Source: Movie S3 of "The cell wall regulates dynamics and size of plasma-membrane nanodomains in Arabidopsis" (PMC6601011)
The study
The authors image fluorescently tagged plasma-membrane proteins in hypocotyl epidermal cells of 5-day-old Arabidopsis thaliana seedlings and track single particles, testing what the cytoskeleton and the cell wall do to their movement.

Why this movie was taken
It is part of the cell wall drug tests. All panels show the plasma-membrane protein LTI6b tagged with photoactivatable GFP (p35S::paGFP-LTI6b), filmed by TIRF microscopy; the GFP signal is grey. Three panels, left to right: 1 h mock; 1 h 5 µM DCB, a herbicide that impairs cellulose synthesis; 1 h 50 µM EGCG, which inhibits the plant's own pectin methylesterase. Magenta lines overlaid on the image are presumably the computed tracks of single particles (the colour is not explained); they are absent in the first frame and present in the last. The paper's matching figure tracks particles over 60 s, but no clock or scale bar is printed, and many frames in the file are repeats.

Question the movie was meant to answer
How do single LTI6b particles move in the membrane in mock-treated cells and in cells with either drug, and do the three conditions differ?

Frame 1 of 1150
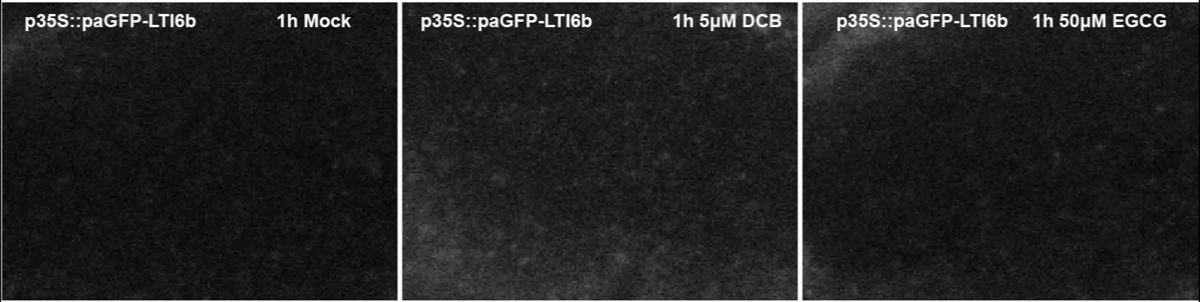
The system is the outer plasma membrane of hypocotyl epidermal cells, a fluid bilayer that turgor presses against a wall of cellulose microfibrils embedded in pectin, with cortical cytoskeleton beneath. LTI6b is a very small protein with two predicted membrane spans and little mass outside the bilayer. In earlier photobleaching work it was among the more mobile plant membrane proteins, so it should report how freely the bilayer lets a protein diffuse. Any hindrance from the wall is probably indirect, through close membrane contact or through other proteins tethered to the wall.

The drugs test that idea: DCB should reduce new cellulose, while EGCG should leave pectin more methylesterified and so change its calcium crosslinking. One hour mainly affects newly made or newly modified wall; most older microfibrils should remain.

In all three conditions, only scattered faint spots rise above the noise, as expected if few paGFP-LTI6b molecules are activated. Each spot may be one molecule or a small cluster. The hazier patches, broadest in the DCB cell, are probably unresolved LTI6b or out-of-focus fluorescence, and are not evidence of a drug effect. No tracks are drawn yet, so this frame shows where particles are, but nothing about their mobility.

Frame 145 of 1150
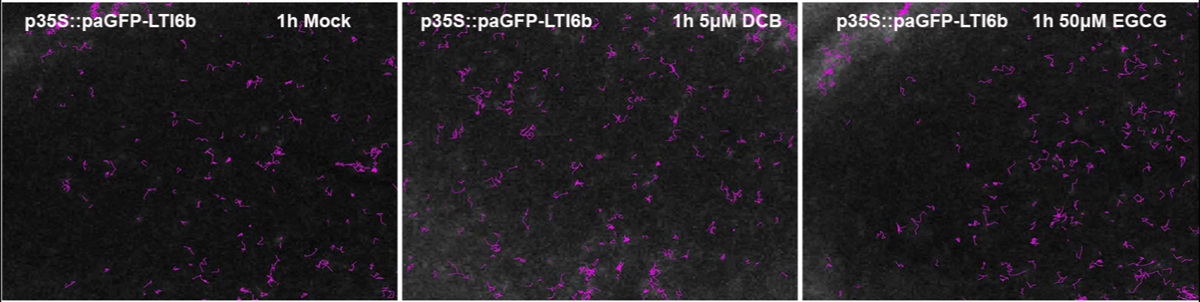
LTI6b is wandering through the membrane in all three conditions: the particles leave short, crooked paths that turn back on themselves and share no obvious direction. That fits thermally driven diffusion better than motor transport along cytoskeletal tracks. Some paths stretch out while others fold into compact knots, so particles may differ in how far they roam, perhaps through transient confinement by the wall or its attachments; brief detection or mislinked neighbours could look the same.

Finished paths stay drawn, so their steady build-up is a cumulative record, not LTI6b accumulating. Each probably ends when the fluorophore bleaches or blinks, or the particle is lost from detection. The drug-treated cells have more paths than mock, DCB the most, but this could reflect activation, expression or membrane contact with the TIRF field, and says nothing about speed. Paths also fill the hazy band in the EGCG cell, so some LTI6b there is probably mobile, although crowding and bright background can also produce false links. Path sizes overlap across conditions, so no drug effect on mobility is evident by eye.

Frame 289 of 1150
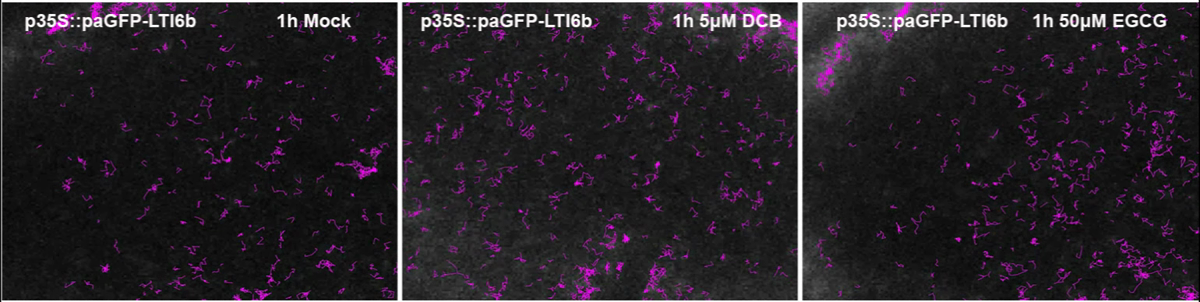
LTI6b keeps diffusing in the same undirected way in all three cells, and the movement is sampled by a turnover of molecules. New short, crooked paths appear in membrane that had none, while most older ones stay fixed, so each particle is followed only briefly before it probably bleaches, blinks or leaves detection. New paths are about as long and tangled as earlier ones, with no sign that mobility drifts. They appear slightly more slowly than before in all three cells, and the DCB haze dims a little, as expected if molecules that were fluorescent at the start are bleaching.

Detections are uneven. In the EGCG cell, paths multiply on one side and within a narrow strip of the haze, while the membrane between gains only a few. That gap probably lies partly beyond the evanescent field, because the outer cell face is curved; it need not lack LTI6b. Dense tangles in this strip and at one edge of the mock cell could be repeatedly visited or confining membrane, but crowding or bright background can also cause false links. No drug effect on mobility is evident by eye.

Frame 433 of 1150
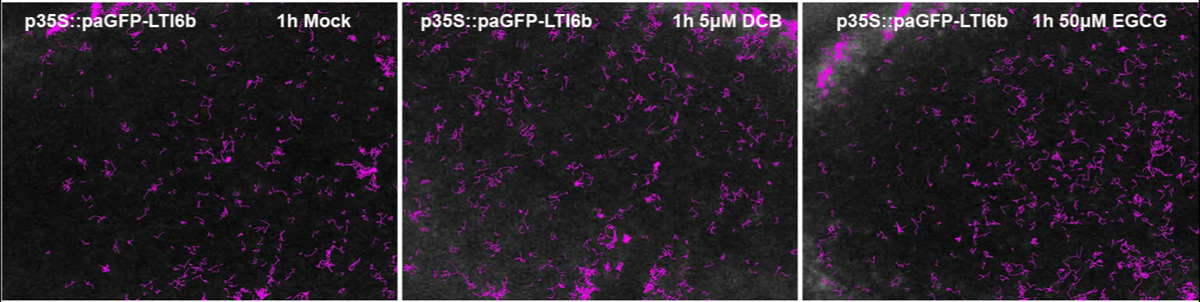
LTI6b keeps wandering without a shared direction in all three cells, but late in this interval more of it becomes detectable in the EGCG cell. From about frame 405, brighter single spots appear quite abruptly over much of the cell face, and the membrane's signal stays grainier afterwards, while the haze brightens only slightly. Short paths follow, both in the sparsely sampled membrane beside the haze and on the already crowded side. So the gap does contain mobile LTI6b. Because the change is sudden and widespread, it probably reflects more molecules being photoactivated, although slightly more membrane within the evanescent field could look similar. A sudden change in mobility an hour into EGCG treatment is less likely, since the new paths are crooked like the others.

The mock and DCB cells instead gain paths more slowly than before, as bleaching would predict. In the mock cell, a narrow row of short paths that had already begun near one edge fills in. Each path still zigzags, so the row probably marks a strip of membrane in better contact with the TIRF field or richer in LTI6b, not transport along a filament. No difference in mobility is evident by eye.

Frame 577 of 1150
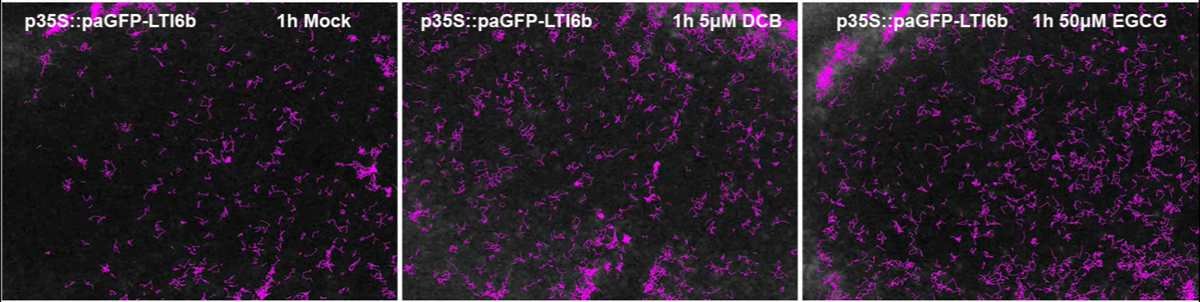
LTI6b keeps diffusing through the EGCG cell's once-sparse membrane. New short, crooked paths appear there throughout the interval, so the late gain I noted earlier was the start of sustained detection rather than a brief burst, and this cell overtakes DCB in drawn paths. Most paths already there keep their shape, including compact knots and one extended zigzag, so their particles are no longer being followed. A knot therefore records a brief, local exploration, not a molecule still held in place. Near the lower part of this region, separate short paths meet and overlap into a band. It looks like one long route but is built from several particles, so it is not evidence of directed travel.

At about frame 507 LTI6b in the DCB cell undergoes the same kind of change: bright single spots suddenly stand out across the membrane, most clearly over its hazy lower part and upper margin, and paths then accumulate several times faster. The same abrupt onset in cells given different drugs suggests a shared cause, probably stronger photoactivation during the recording, rather than a wall effect on the protein. Mock gains paths at its slowest rate so far. The conditions increasingly differ in how many particles are sampled, but path shapes and extents still overlap, giving no visible evidence of altered mobility.

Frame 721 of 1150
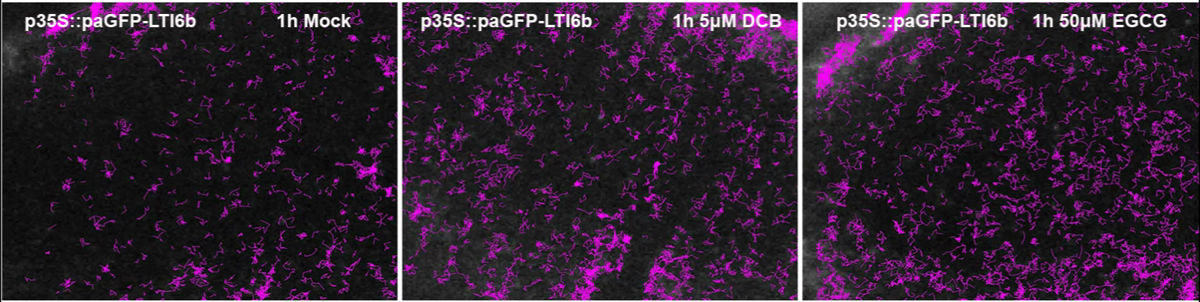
LTI6b continues its undirected diffusion, and more of it now becomes trackable in every cell. The DCB cell gains drawn paths as fast as the EGCG cell: new short, crooked paths fill its hazy membrane and upper margin, and two slanted strips at its lower edge thicken on either side of a sparse gap. The strips stay in place while they fill, so they probably mark fixed geometry, perhaps the curved margins of neighbouring cells, rather than LTI6b gathering there.

The mock cell, slow until now, changes too: at about frame 620 brighter single spots appear across its membrane, and its paths then accumulate faster. All three cells have thus shown such an onset, including the one without a drug, so it is probably a step in photoactivation and not a response to altered cellulose or pectin.

In the EGCG cell, the membrane beside the haze keeps gaining scattered paths. A few are fairly stretched out, as a random walk of few steps can be by chance, and others are compact. One path there grows into a branched figure; a single particle cannot branch, so several must have crossed the same patch or been linked wrongly. The dense band in the haze is similarly too crowded to read as confinement. Neither drug visibly frees or slows LTI6b.

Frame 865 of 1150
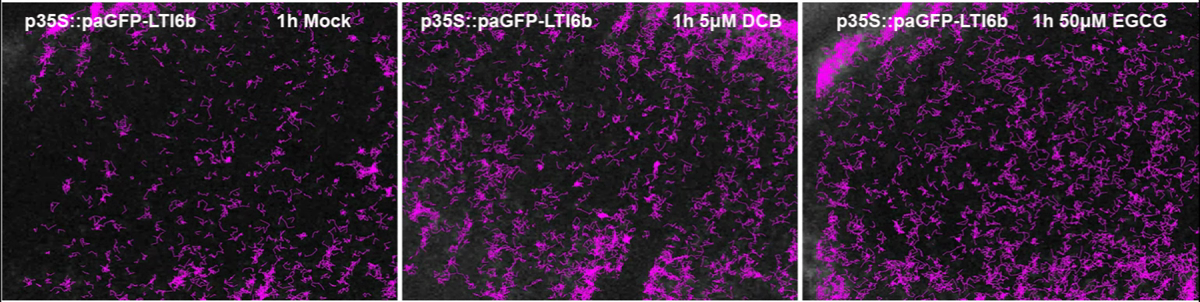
LTI6b keeps diffusing without a shared direction, and it now reaches much of the small open membrane left between older paths. On the crowded side of the EGCG cell, new crooked paths gradually fill these gaps and extend the dense lower band, while faint spots appear and fade nearby, as expected for briefly fluorescent molecules. Many gaps were therefore simply unsampled, and the scatter shows no regular lattice of excluded membrane. Finer or short-lived barriers set by the wall or cytoskeleton could still exist below this resolution.

The mock cell now gains paths nearly three times as fast as before its own onset of bright spots, though still about half as fast as the treated cells. More than half of its new paths lie in the lower membrane, and others build two rows near an upper margin that probably follow cell geometry. The DCB cell gains paths in both its hazy lower membrane and its upper margin, yet the gap between the two slanted strips stays sparse, which supports a boundary between cells or membrane beyond the evanescent field.

Overlapping paths increasingly hide individual routes, especially with EGCG, so their density cannot be read as faster or freer movement. The separable paths still show no obvious drug effect.

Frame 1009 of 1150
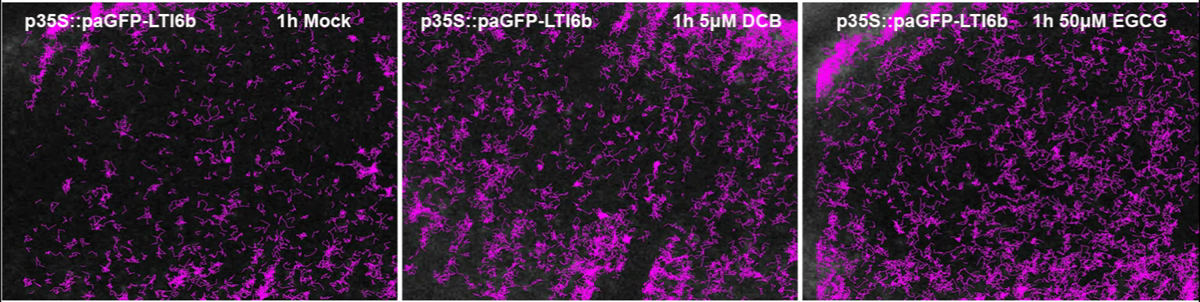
LTI6b continues its undirected diffusion, and fresh molecules are still being sampled steadily. The mock cell adds paths as fast as in the previous interval, mostly scattered through its lower membrane and along the rows near its upper margin. The DCB cell gains more, mainly in its hazy lower membrane and along its upper edge, and the EGCG cell's crowded side thickens further. Most isolated paths keep their shape, so their particles finished being followed earlier. In both treated cells the gain is a little slower than before, partly because new paths now fall on old ones.

In the EGCG cell, haze persists outside the dense strip but yields almost no paths. The strip's outer side and the paths below it stop along the same straight line, which is probably the limit of the tracked area rather than a cell boundary or wall barrier. The absence of paths beyond it therefore does not mean absent or immobile protein.

Across conditions, separable paths remain similarly short and crooked, so neither drug has an obvious effect on mobility by eye. A modest difference would need displacements measured per particle, because path number mainly reflects detection.

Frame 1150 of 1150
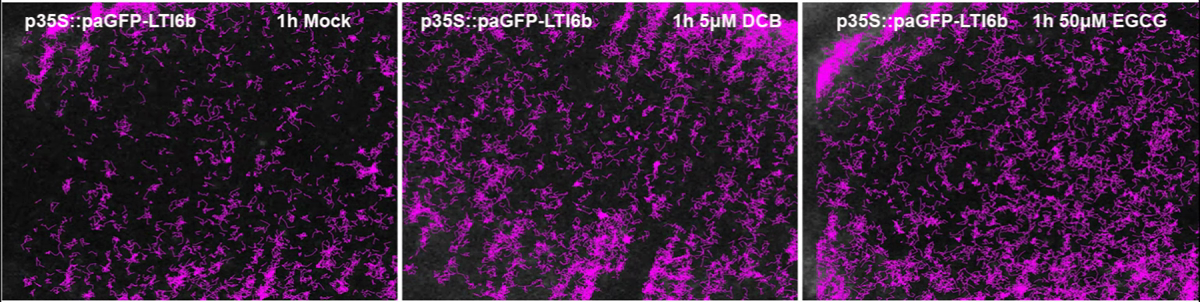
LTI6b ends the movie as it began, exploring small patches of membrane by undirected diffusion, and new particles are still being detected. The mock cell gains paths as steadily as before, mainly in its lower membrane, whereas gain slows in both treated cells. That slowing may mean fewer molecules still to activate, but new paths are also harder to register over the dense older ones, which cover far less of the mock cell. On the crowded side of the EGCG cell, short, crooked paths keep filling the remaining gaps, while older paths stay fixed, and the DCB cell's sparse gap persists.

By eye, then, neither drug abolishes LTI6b movement, gives it a direction or clearly changes its range. That would fit a protein with almost nothing outside the bilayer for the wall to hold: in other work, plant membrane proteins projecting into the wall space were slow and sped up when the wall was disturbed (PMC3865442). An older wall still mostly intact after one hour would fit too; the movie cannot separate these. With one field per treatment and unequal sampling, a modest change in diffusion could still be present.

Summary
LTI6b is a very small protein that diffuses in the plasma membrane, a fluid bilayer pressed by turgor against the cellulose-pectin wall. At frame 1, all three cells show only faint spots, each perhaps one photoactivated molecule or a small cluster. By frame 289, their paths are short, crooked and without a shared direction, as expected for thermally driven diffusion rather than transport along the cytoskeleton.

Bright LTI6b spots then become more detectable abruptly in each cell in turn: EGCG at about frame 405, DCB at about 507 and mock at about 620. Paths accumulate faster after each onset. Because the mock cell does this too, the cause is probably stronger photoactivation, not a drug. Finished paths stay drawn, so the build-up records successive molecules becoming visible and then probably bleaching, not LTI6b accumulating. From frame 865 to 1150 drawn path area still grows by about 56% in mock and 40% in the treated cells, and new paths keep the same character. These times are frame numbers only: there is no clock, and some frames repeat.

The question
The movie answers this partly. It shows clearly that LTI6b particles make short, undirected, irregular walks in all three conditions. Frames 145 and 289 show this best, before paths overlap.

Whether the conditions differ is not settled. Neither drug abolishes movement or gives it a direction. Median path extents at frame 289 lie within about 10% of each other. The openness of separable paths (extent relative to drawn area) also overlaps at frame 145: about 0.33 in mock, 0.30 with DCB and 0.35 with EGCG. In another movie of the paper the same measure does separate LTI6b (0.32) from FLS2 (0.27) and PIN3 (0.25), so a drug effect as large as those protein differences would probably have shown. A modest change could be hidden, because there is one field per treatment, no scale or clock, and path number reflects detection, not speed. The mock control also needs care: the same recording appears in the paper's plasmolysis movie labelled 0.5 M mannitol, so one of the labels is probably wrong. Per-particle displacements from several cells would be needed.

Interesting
1. Slanted strips of dense paths appear in the mock and DCB cells, and a sparse gap persists in the DCB cell (frames 145 to 1150, clearest after 577). They probably follow cell margins or close membrane contact with the TIRF field. Alignment with wall or cortical microtubules is possible but much less certain. Co-imaging a cell-outline dye, labelled cellulose and a microtubule marker would distinguish these.

2. Compact knots and stretched paths coexist in every condition, clearest at frame 289. LTI6b may switch between free and transiently confined movement, but I have low confidence, since random walks, different path durations and linking errors produce the same range. Compare the paths with simulated diffusion of matched duration and localisation error.

3. A dense tangle at the mock cell's side edge is already forming at frame 145 and remains to frame 1150. It might be a membrane patch that retains or repeatedly receives LTI6b, but crowding and false links are more likely. Much sparser activation, with endocytic or membrane-contact markers, would test whether particles dwell longer there.

